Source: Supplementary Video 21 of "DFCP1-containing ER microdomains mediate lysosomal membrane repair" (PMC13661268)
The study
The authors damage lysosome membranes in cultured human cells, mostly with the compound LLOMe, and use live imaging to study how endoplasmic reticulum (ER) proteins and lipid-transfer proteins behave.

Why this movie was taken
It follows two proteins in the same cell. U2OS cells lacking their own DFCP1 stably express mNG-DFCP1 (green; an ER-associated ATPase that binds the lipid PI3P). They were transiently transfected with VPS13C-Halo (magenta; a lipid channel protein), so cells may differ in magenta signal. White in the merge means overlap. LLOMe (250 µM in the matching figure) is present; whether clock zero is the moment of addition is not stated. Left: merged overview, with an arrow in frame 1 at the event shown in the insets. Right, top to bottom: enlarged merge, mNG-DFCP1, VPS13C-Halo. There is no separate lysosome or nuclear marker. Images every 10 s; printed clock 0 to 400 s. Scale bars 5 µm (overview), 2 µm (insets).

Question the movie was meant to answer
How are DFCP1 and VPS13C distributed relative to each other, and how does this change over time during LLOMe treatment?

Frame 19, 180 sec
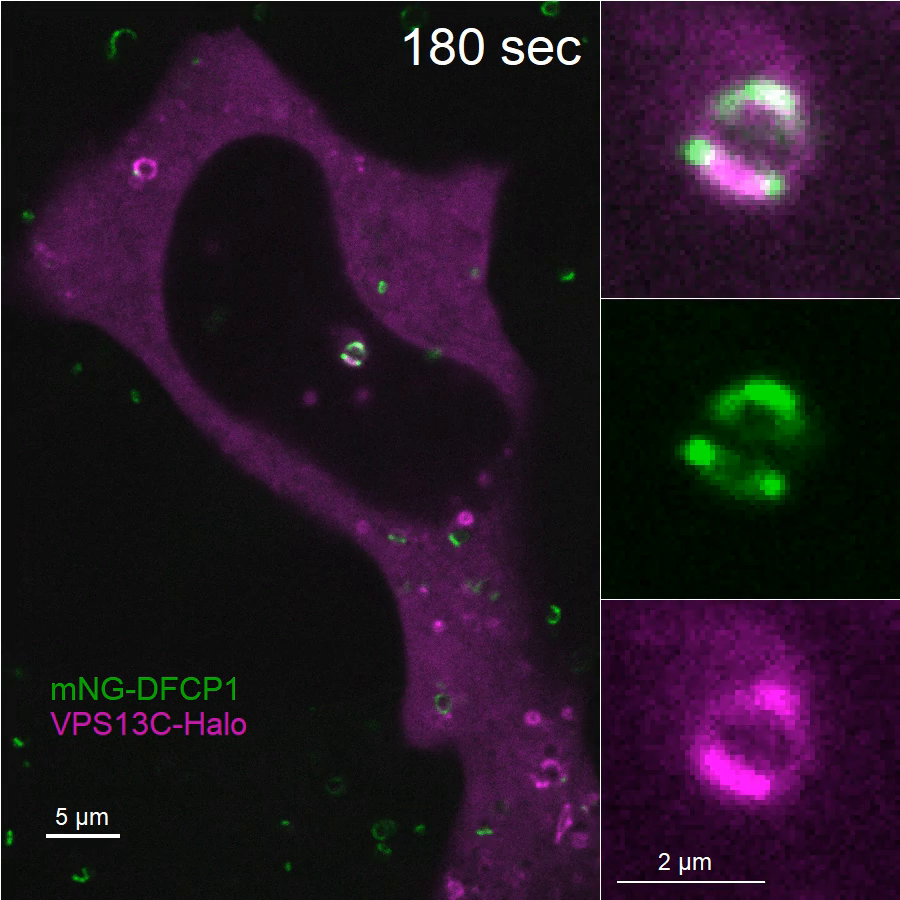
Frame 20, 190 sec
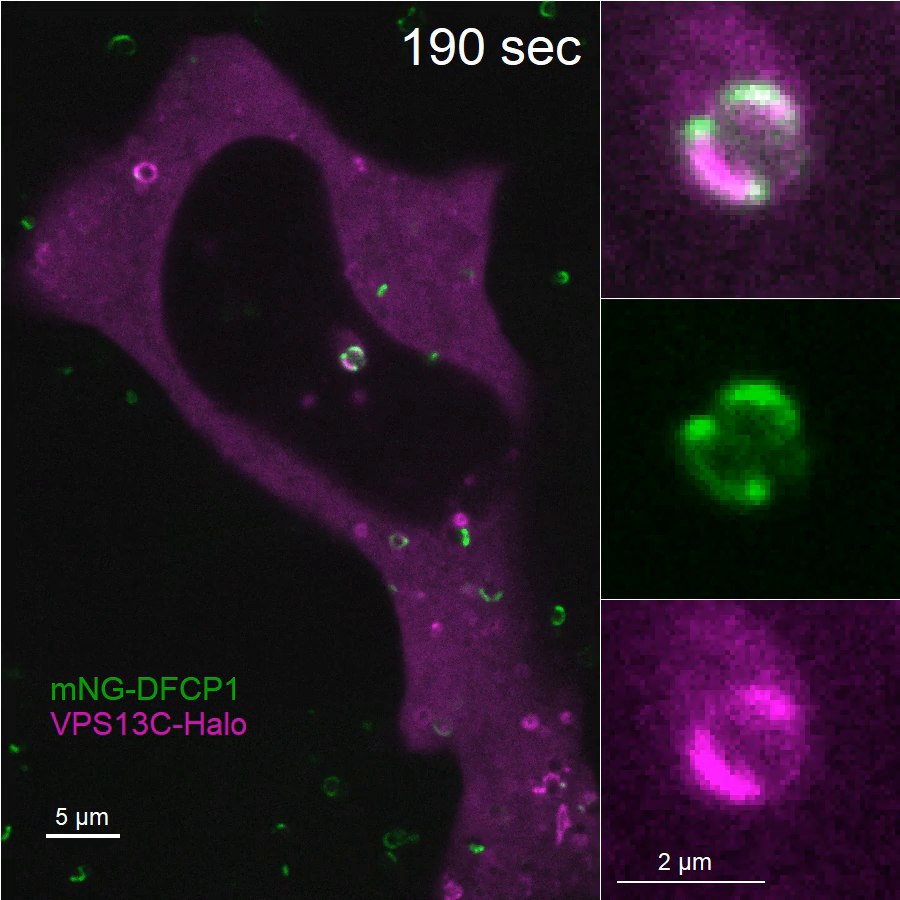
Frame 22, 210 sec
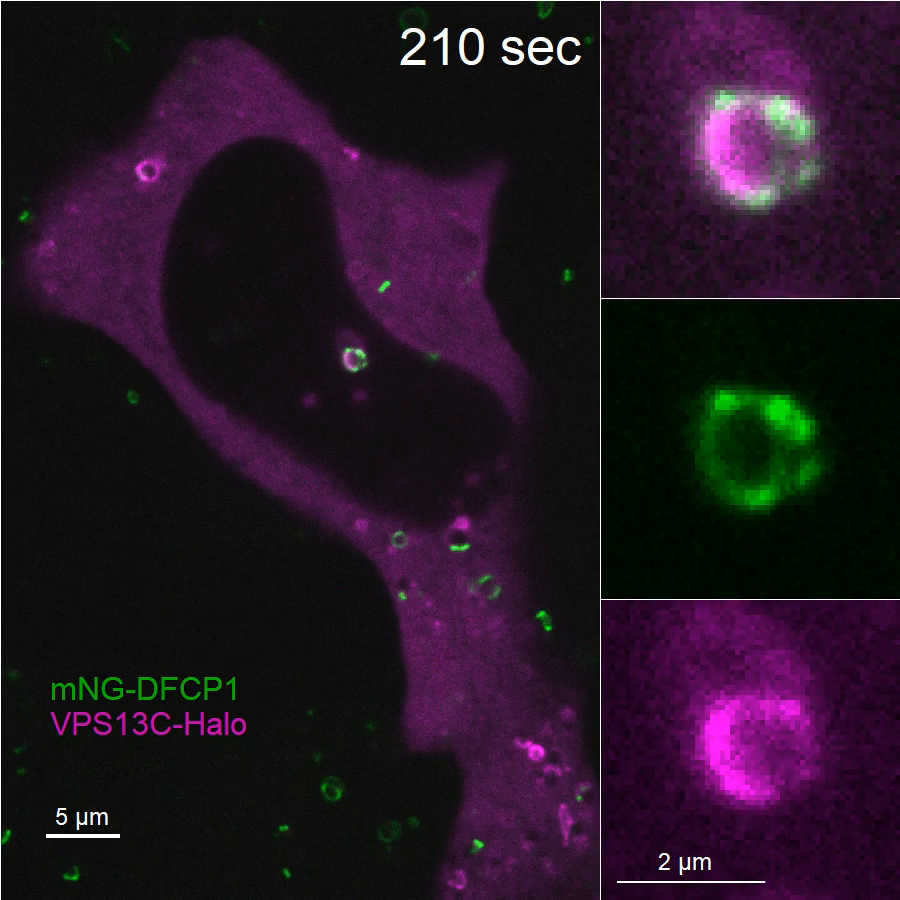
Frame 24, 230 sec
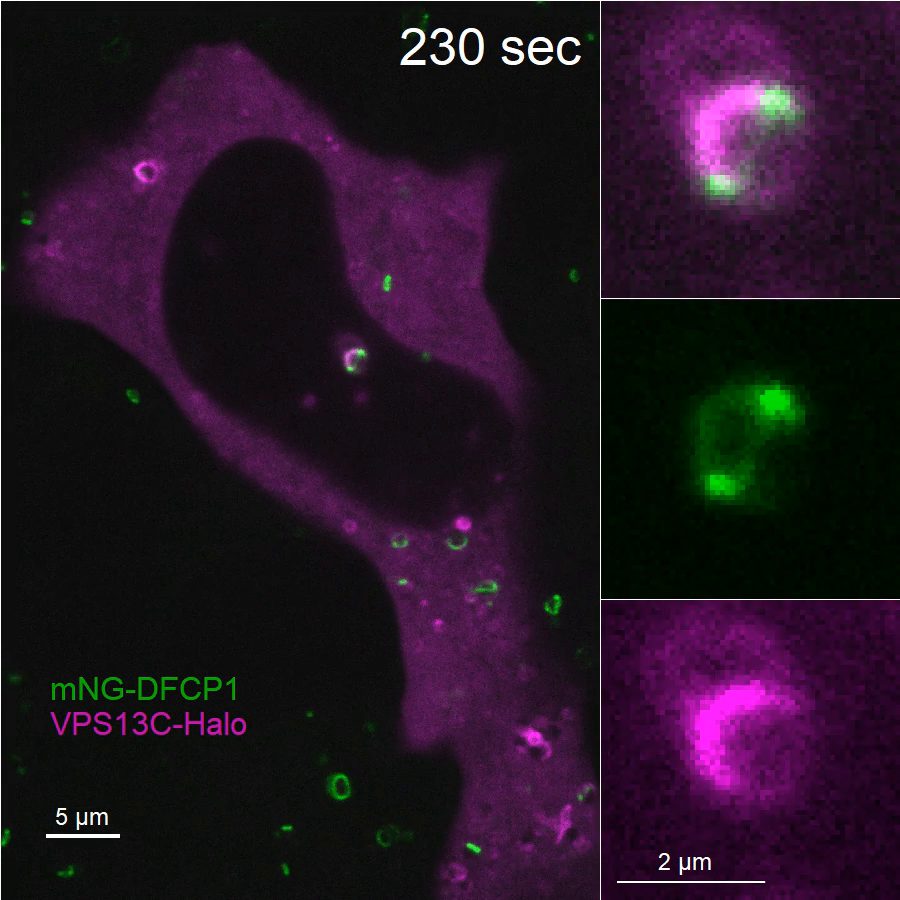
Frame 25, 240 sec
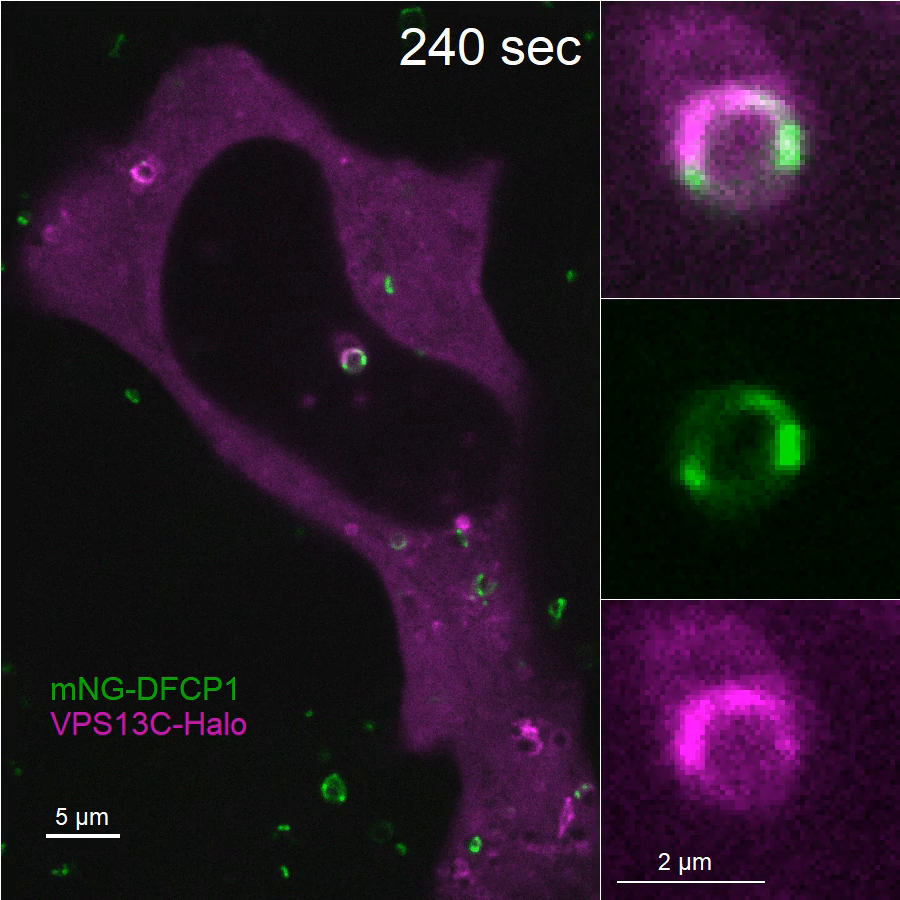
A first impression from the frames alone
The DFCP1/VPS13C pattern turns in one direction for about 100 s, after shifting the other way. Seen: read as a clock face, the VPS13C peak moves from about 7 o'clock (180 s) through 9 (210 s) and 12 (250 s) to about 3 (280 s). The lower DFCP1 spot moves the same way from about 5 to about 11, while the vesicle hardly changes place. Before this, from 110 to 170 s, the first domain extended or shifted the opposite way. Random tumbling should reverse often. Inference: either motors or ER drag rotate the vesicle, or a chemical front (PI3P, ER contact) travels round it. The leading DFCP1 end seems to move further than the trailing one, so the domain widens as it turns, which rigid rotation alone would not produce. Identity of the leading spot between 220 and 240 s is uncertain.

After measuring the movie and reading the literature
Repair patches occasionally turn around damaged lysosomes
On two damaged lysosomes that were measured, a patch of lipid-transfer protein moved round the rim and then reversed, which looks more like the patch turning as a unit than a repair wave, but it is rare and its cause is untested.

When lysosomes are damaged, DFCP1 builds ER domains on part of their surface and VPS13C gathers there. Does such a patch move round the lysosome, and why? I can answer the first part for two lysosomes; the second is untested, because no movie has a lysosome landmark usable for this or a motor or actin inhibitor.

In the marked vesicle the VPS13C arc moves 233 degrees clockwise between 180 and 280 s. The trailing DFCP1 spot moves 160 degrees the same way; the leading spot about 295, with uncertain identity at 220-250 s. An earlier turn of about 40 degrees the other way is present. Two corrections: the uninterrupted clockwise run is only seven steps (frames 23-29), and from 290 s the pattern swings back and forth. A run this long is unremarkable among random steps (P about 0.11), so this vesicle does not by itself show persistent turning.

In Video 22, one wild-type lysosome holds its VPS13C cap still for 42 frames, then turns clockwise 378 degrees in 12 of 12 steps, and back 410 degrees in 12 of 12. The two ends of the cap travel nearly equal distances, 285 and 295 degrees out and 405 and 425 back, and a fixed centre gives the same answer. Against this, step-by-step agreement of the two ends is weak, and the return angle is sensitive to centring. A census found this behaviour in 1 of 94 polarised tracks, so the vesicle is an exception found after looking, and its run-length P of 0.003 does not survive that correction.

My reading is that in these two lysosomes the pattern turns as a unit, with growth added in the marked one. A travelling front would have to gain and lose equally at both ends in both directions. Growth alone would move the ends apart. The wider leading travel is compatible with growth during turning and does not need a signal wave; out-of-plane turning may contribute. No preferred direction was seen: both lysosomes turned both ways. Active driving, and whether the lysosome turns or only its ER coat slides, remain inference. Widening preceded turning in both, but the upper-left vesicle widened without turning.

The source paper describes rings, cups and 'highly dynamic' partial wrapping, and I found no mention of turning in the passages read; its figures could not be opened. The nearest paper I opened reports microtubule-dependent rotation of phagosomes. What is left as new is a rare instance on damaged lysosomes marked by an ER repair domain. A luminal fiducial, faster imaging and nocodazole would decide it.

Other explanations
1) Chemical front round the rim, about 15%: possible as a component, and the weak edge-step correlation leaves room for it; but equal net gain and loss at both edges in both directions is awkward for a front.
2) Outward growth only, about 5%: predicts ends moving oppositely; contradicted in frames 19-29, but fits the spread to 150-160 s and the upper-left vesicle (green width 70 to 285 deg, frames 29-41).
3) Passive tumbling, about 10-15%: fits the marked vesicle (P about 0.11) and its swings after 280 s. For Video 22 the longest-run test gives P about 0.003 for that vesicle, but it is the best of 94 tracks, so this P does not survive correction; the back-to-back 12 and 12 pattern after 42 still frames is the stronger argument, and is post hoc. Seven of 94 tracks, including this one, reach 180 deg with any sign pattern; of the other six named by a check with larger or similar net values, none had more than 9 of 12 steps the same way, as tumbling or weak polarity would give.
4) Artefact, under 5%. Ten-second sampling may alias steps after 280 s. Out-of-plane turning can mimic widening in one plane; not separable here.

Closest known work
Nearest opened: PMC9512794, phagosomes in macrophages rotate between translational runs at up to 0.15 rad/s, lost with nocodazole; it cites the group's earlier report of rotation from dynein-kinesin tug-of-war at microtubule intersections. Same: turning of a micrometre-size endolysosomal organelle; Video 22 mean about 3 deg/s (0.055 rad/s) is within that range. Left as new: a damaged lysosome, with an ER-lysosome repair domain as the turning mark, seen in 2 lysosomes, and its return by a similar angle in 1.
PMC5638882 (abstract only): rotation of endocytic gold-nanorod cargo. PMC8316374 (abstract only): ER tethering restrains endolysosome motility.
PMC12081312 (opened for keywords, a check: no match) and PMC13328759 (opened for keywords, a check: only image-processing use of 'rotated'): VPS13C on damaged lysosomes.
PMC13661268 (source, opened): domain formation, no turning found.

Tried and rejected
Census of Video 22 wild-type half: 107 tracks of 25 frames or more, 94 polarised, 1 meets the persistent-turning rule (the vesicle already chosen); sustained turning is not general. Edge-by-edge rigidity: net travel agrees, step correlation mostly weak. Upper-left vesicle in main movie: cap stays near 9-10 o'clock for frames 27-36 and widens, so widening does not suffice for turning; an earlier crop was misplaced. Neighbour-cell DFCP1 rings too small and mobile to unwrap. Video 12 bar orientation 20 to 179 deg over frames 1-9 in one sense, but its centroid travels and LAMP1 is too dim as a fiducial. Second Video 22 lysosome keeps its cap near the top for frames 62-110, by eye. Video 22 angles after frame 166 weakly polarised, not used.

